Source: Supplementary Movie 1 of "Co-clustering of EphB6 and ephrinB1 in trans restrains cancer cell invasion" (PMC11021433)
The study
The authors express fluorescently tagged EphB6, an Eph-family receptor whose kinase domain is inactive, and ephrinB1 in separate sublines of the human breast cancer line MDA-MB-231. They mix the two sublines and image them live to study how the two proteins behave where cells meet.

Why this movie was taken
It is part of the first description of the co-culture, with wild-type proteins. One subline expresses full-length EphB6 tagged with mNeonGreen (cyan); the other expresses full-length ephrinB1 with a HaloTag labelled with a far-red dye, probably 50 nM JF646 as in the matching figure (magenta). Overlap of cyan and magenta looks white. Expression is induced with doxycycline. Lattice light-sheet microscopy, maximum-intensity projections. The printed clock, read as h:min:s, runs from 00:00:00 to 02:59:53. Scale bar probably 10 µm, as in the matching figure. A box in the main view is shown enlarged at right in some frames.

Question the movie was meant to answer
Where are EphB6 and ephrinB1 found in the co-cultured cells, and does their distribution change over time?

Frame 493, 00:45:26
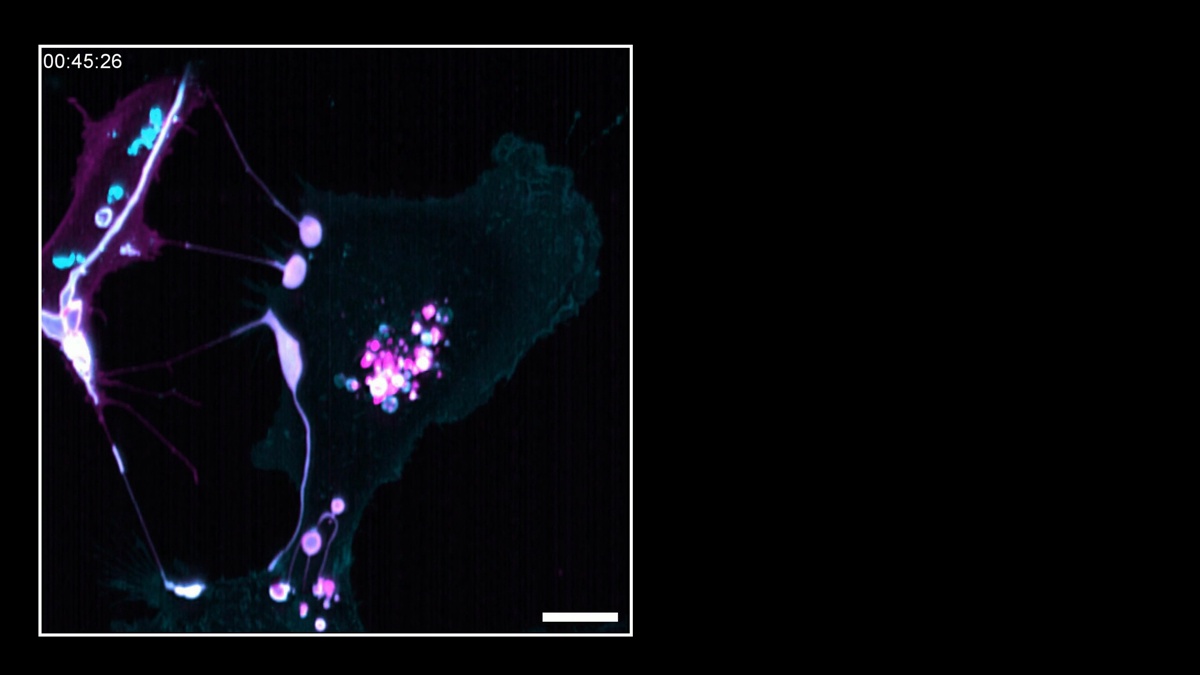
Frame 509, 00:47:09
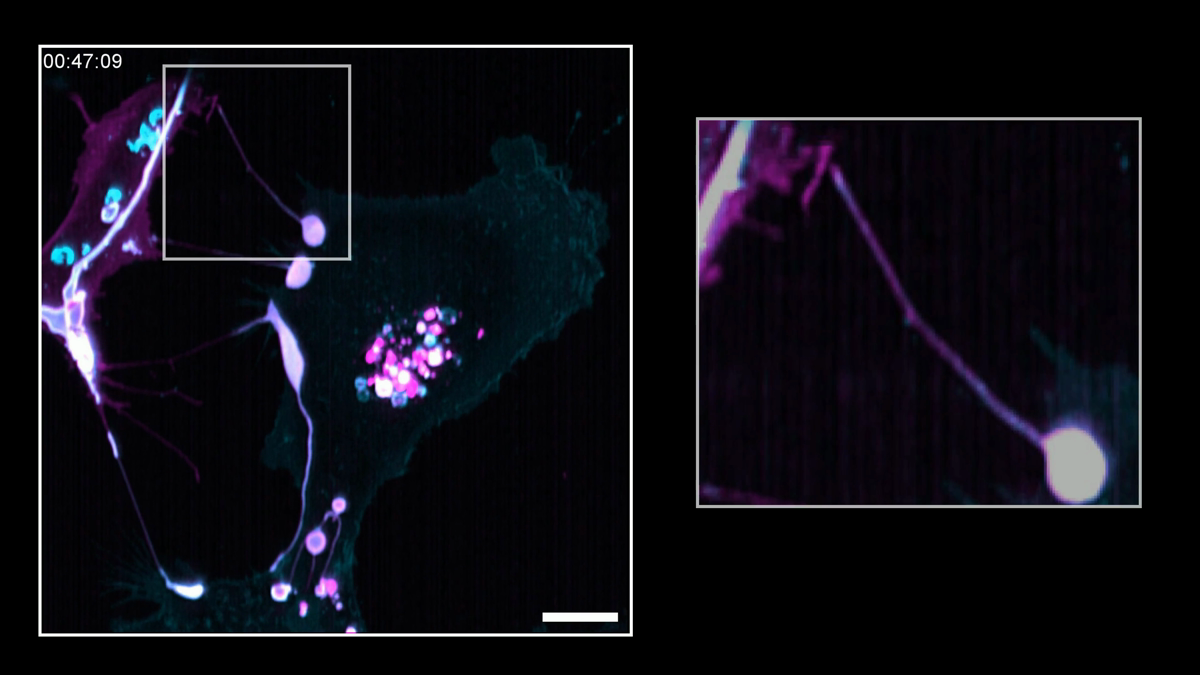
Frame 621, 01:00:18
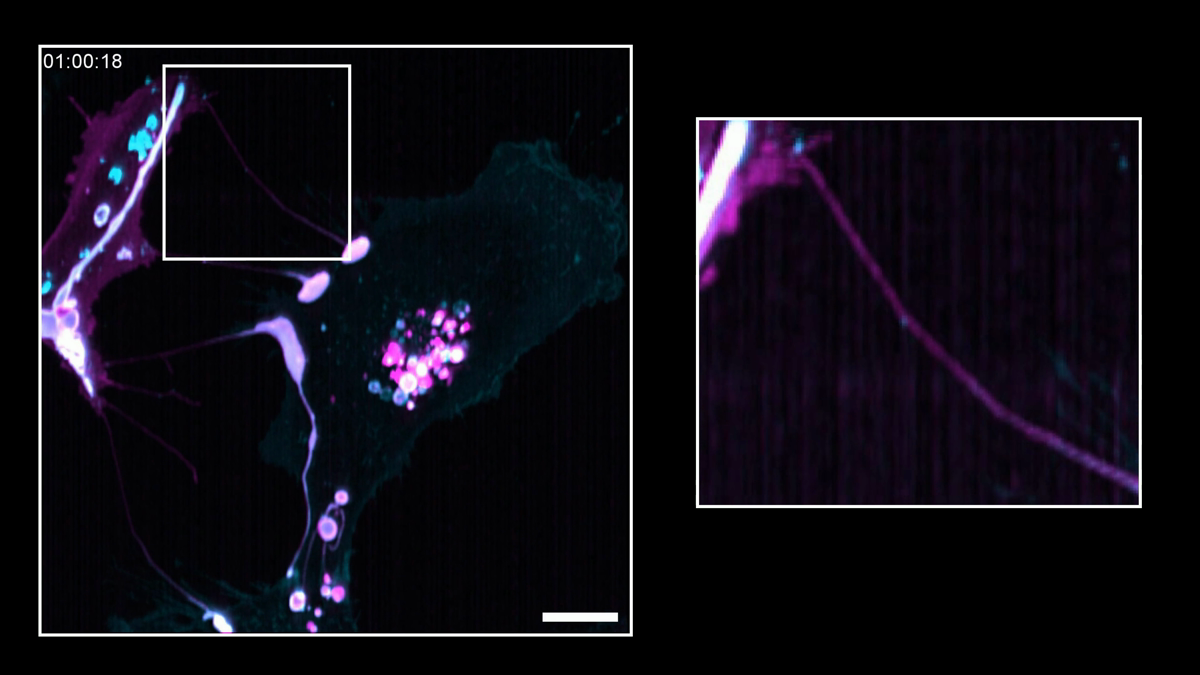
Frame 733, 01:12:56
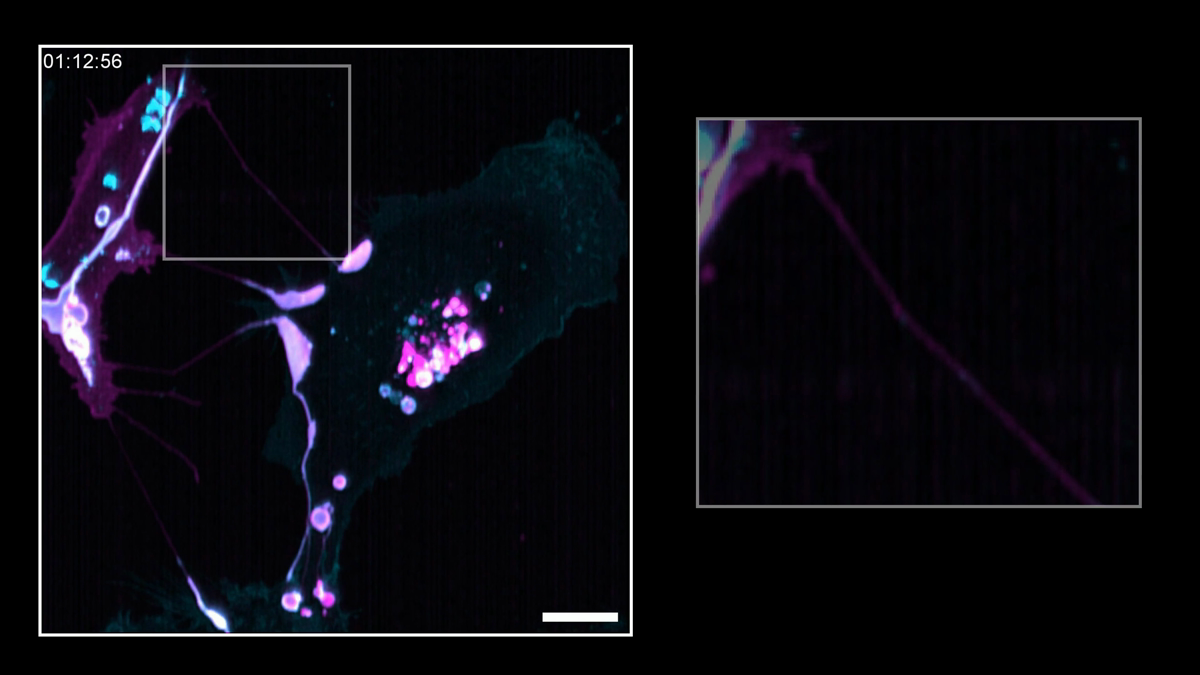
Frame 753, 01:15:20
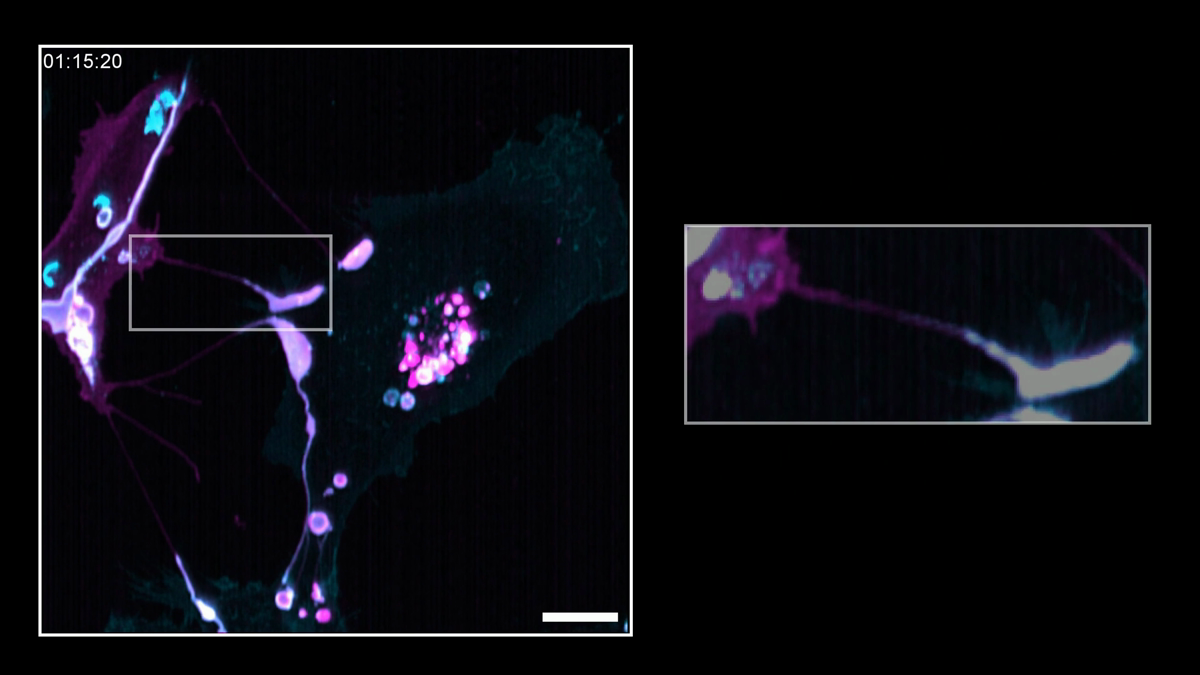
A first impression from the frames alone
The ligand cell repeatedly reels in receptor-ligand parcels, and no opposite traffic along the threads is seen. Seen: discrete double-positive parcels leave contact complex on the EphB6 side and travel to the ephrinB1 cell on every tether, more than once on most, at about 0.8-3 µm/min. No double-positive parcel was tracked the full way to the EphB6 cell along an exposed thread. Established: actin retrograde flow carries bound virus along protrusions at similar speed (PMC2518865). Inference: the exposed thread is mainly a protrusion of the ephrinB1 cell, whose actin drags bound EphB6, with its neighbour's membrane, as cargo. This would give the ligand cell a long-range route to strip receptor from a cell that has already moved away. The background does not predict a direction.

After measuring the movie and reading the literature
Receptor parcels travel toward the ligand cell
In this film, all 22 tracked blobs of EphB6 bound to ephrinB1 moved along four thin threads toward one ephrinB1 cell, as the paper itself reports in words and in a figure, although in another of its films one blob went the other way.

What is untested comes first. Nothing here labels or blocks actin, and no marker separates the two cells' membranes, so the proposed cause, a pull by the ephrinB1 cell, is inferred. My one substitute test, flow of the thread itself, showed no clear direction in 7 of 8 windows.

What is seen. An EphB6 cell has moved away from an ephrinB1 cell, leaving thin threads between bright contact bulbs and the ephrinB1 cell edge; a second EphB6 cell holds the lowest thread. Kymographs show parcels positive for both proteins leaving the bulb side and running to the ephrinB1 cell on all four threads. I followed 22: all 22 moved that way, at 0.63-3.65 µm/min, median 1.84. They were chosen by eye, but a test needing no chosen tracks gave the same direction on 4 of 4 threads. Of 9 parcels tried with a tracker that had no preferred direction, 6 were followed successfully, with MSD exponents of 1.68-1.96; 3 were lost. This is one ephrinB1 cell in one movie.

Elsewhere it is less clean. In Movie 6 about five fronts or parcels run to the ephrinB1 cell by eye, but one double-positive parcel ran toward the EphB6 cell over frames 763-787, about 6.6 µm in 2 min. That tube was covered with EphB6 signal, unlike the exposed threads in Movie 1. In Movie 4 one tube leans the same way and one the opposite way; EphB1 in Movie 2 shows no direction. One-way traffic is a feature of this movie, not a rule.

What it may mean. Median speed is in the range of actin retrograde flow, and the paper's model makes these threads ephrinB1-cell protrusions. Against simple flow, speeds differ on one thread, whereas virus particles on one protrusion moved at one speed. Sliding under tension remains a serious rival. At 7 arrival sites signal stayed near the edge for 19-62 min, in 3 until the movie ended. Entry, and stripping of receptor, are not shown.

What was known. The paper states that smaller clusters are internalized by ephrinB1 cells and "rarely in the opposite direction", citing this movie, and Fig. 1c prints three of these threads with moving parcels. Reverse transfer of Eph receptors into ephrin cells is established for EphB2. In the passages read, the paper gives no speed, and calls the motion lateral diffusion, which these kymographs make unlikely here. The finding itself is in the source paper.

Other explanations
1. Tension or membrane flow: the EphB6 sleeve breaks and fragments slide along a tension gradient, or thread membrane is drawn in as a whole. For: sleeve edges advance and retract, a contact tube breaks into beads late, and speeds vary on one thread. Against: nothing decisive. About 27%.
2. Lateral diffusion along the double-membrane tubes, the paper's wording. Against: 22 of 22 in one direction, and exponents 1.68-1.96 on 6 parcels. For: the parcel choice favours directed ones, and Movies 2 and 4 gave no consistent direction. About 6%.
3. Motor transport of vesicles inside the thread. Against: slow, often long parcels that halt at the cell edge. Not tested. About 5%.
4. Drift or display artefact. Against: bulbs and thread ends move slowly or the other way while parcels cross between them; slopes continue through brightness steps. Under 2%.
5. Direction set by the inactive kinase, the paper's explanation, citing kinase-inactive EphB2. It concerns which cell takes up clusters and can coexist with flow. EphB1 in Movie 2 could not settle it (ratio about 1); kinase-inactive EphB1 (Movie 3) was not opened.

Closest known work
Nearest, PMC11021433 (opened): same movie, same cargo and same direction, stated and shown. What is left as new is only speed, directedness, parking at the edge and one reverse run.
PMC2518865 (opened): HPV-16 particles move along protrusions at 2.2 ± 0.8 µm/min with actin retrograde flow, stopped by blebbistatin and slowed or stopped by other actin drugs; same geometry and similar speed, but the cargo is a virus, with no second cell.
PMC6781437 (opened, passages): EphB2/ephrinB1 clusters pass between cells both ways, including reverse transfer of EphB2 lacking its cytoplasmic part into ephrinB cells; no traffic along long threads in the passages read.
PMC5836524 (opened, passages): clathrin/Eps15R in EphB2-ephrinB1 trans-endocytosis; no thread traffic in the passages read.
PMC8131103 and PMC7968926 (abstracts only): cytoneme signalling, more distant.

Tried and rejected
Rearward flow of the ephrinB1 signal in 8 parcel-free windows: ratios R 0.84-1.46 and G 0.90-1.59, except T3 frames 1430-1530 (3.97, 3.38), probably parcel tails; not supported. Free filopodium: ratio 1.57-1.71 with the optimum at or close to the search limit, uninformative. Symmetric tracking on T4: 3 of 3 lost, discarded. Movies 2 and 4 line-integral test: 0.58-1.42, not decisive and partly opposite. Movie 6 reverse track: checked with a narrow band and in frames, and kept; the automatic peak jumped once, near frame 780. Searches gave no closer paper.

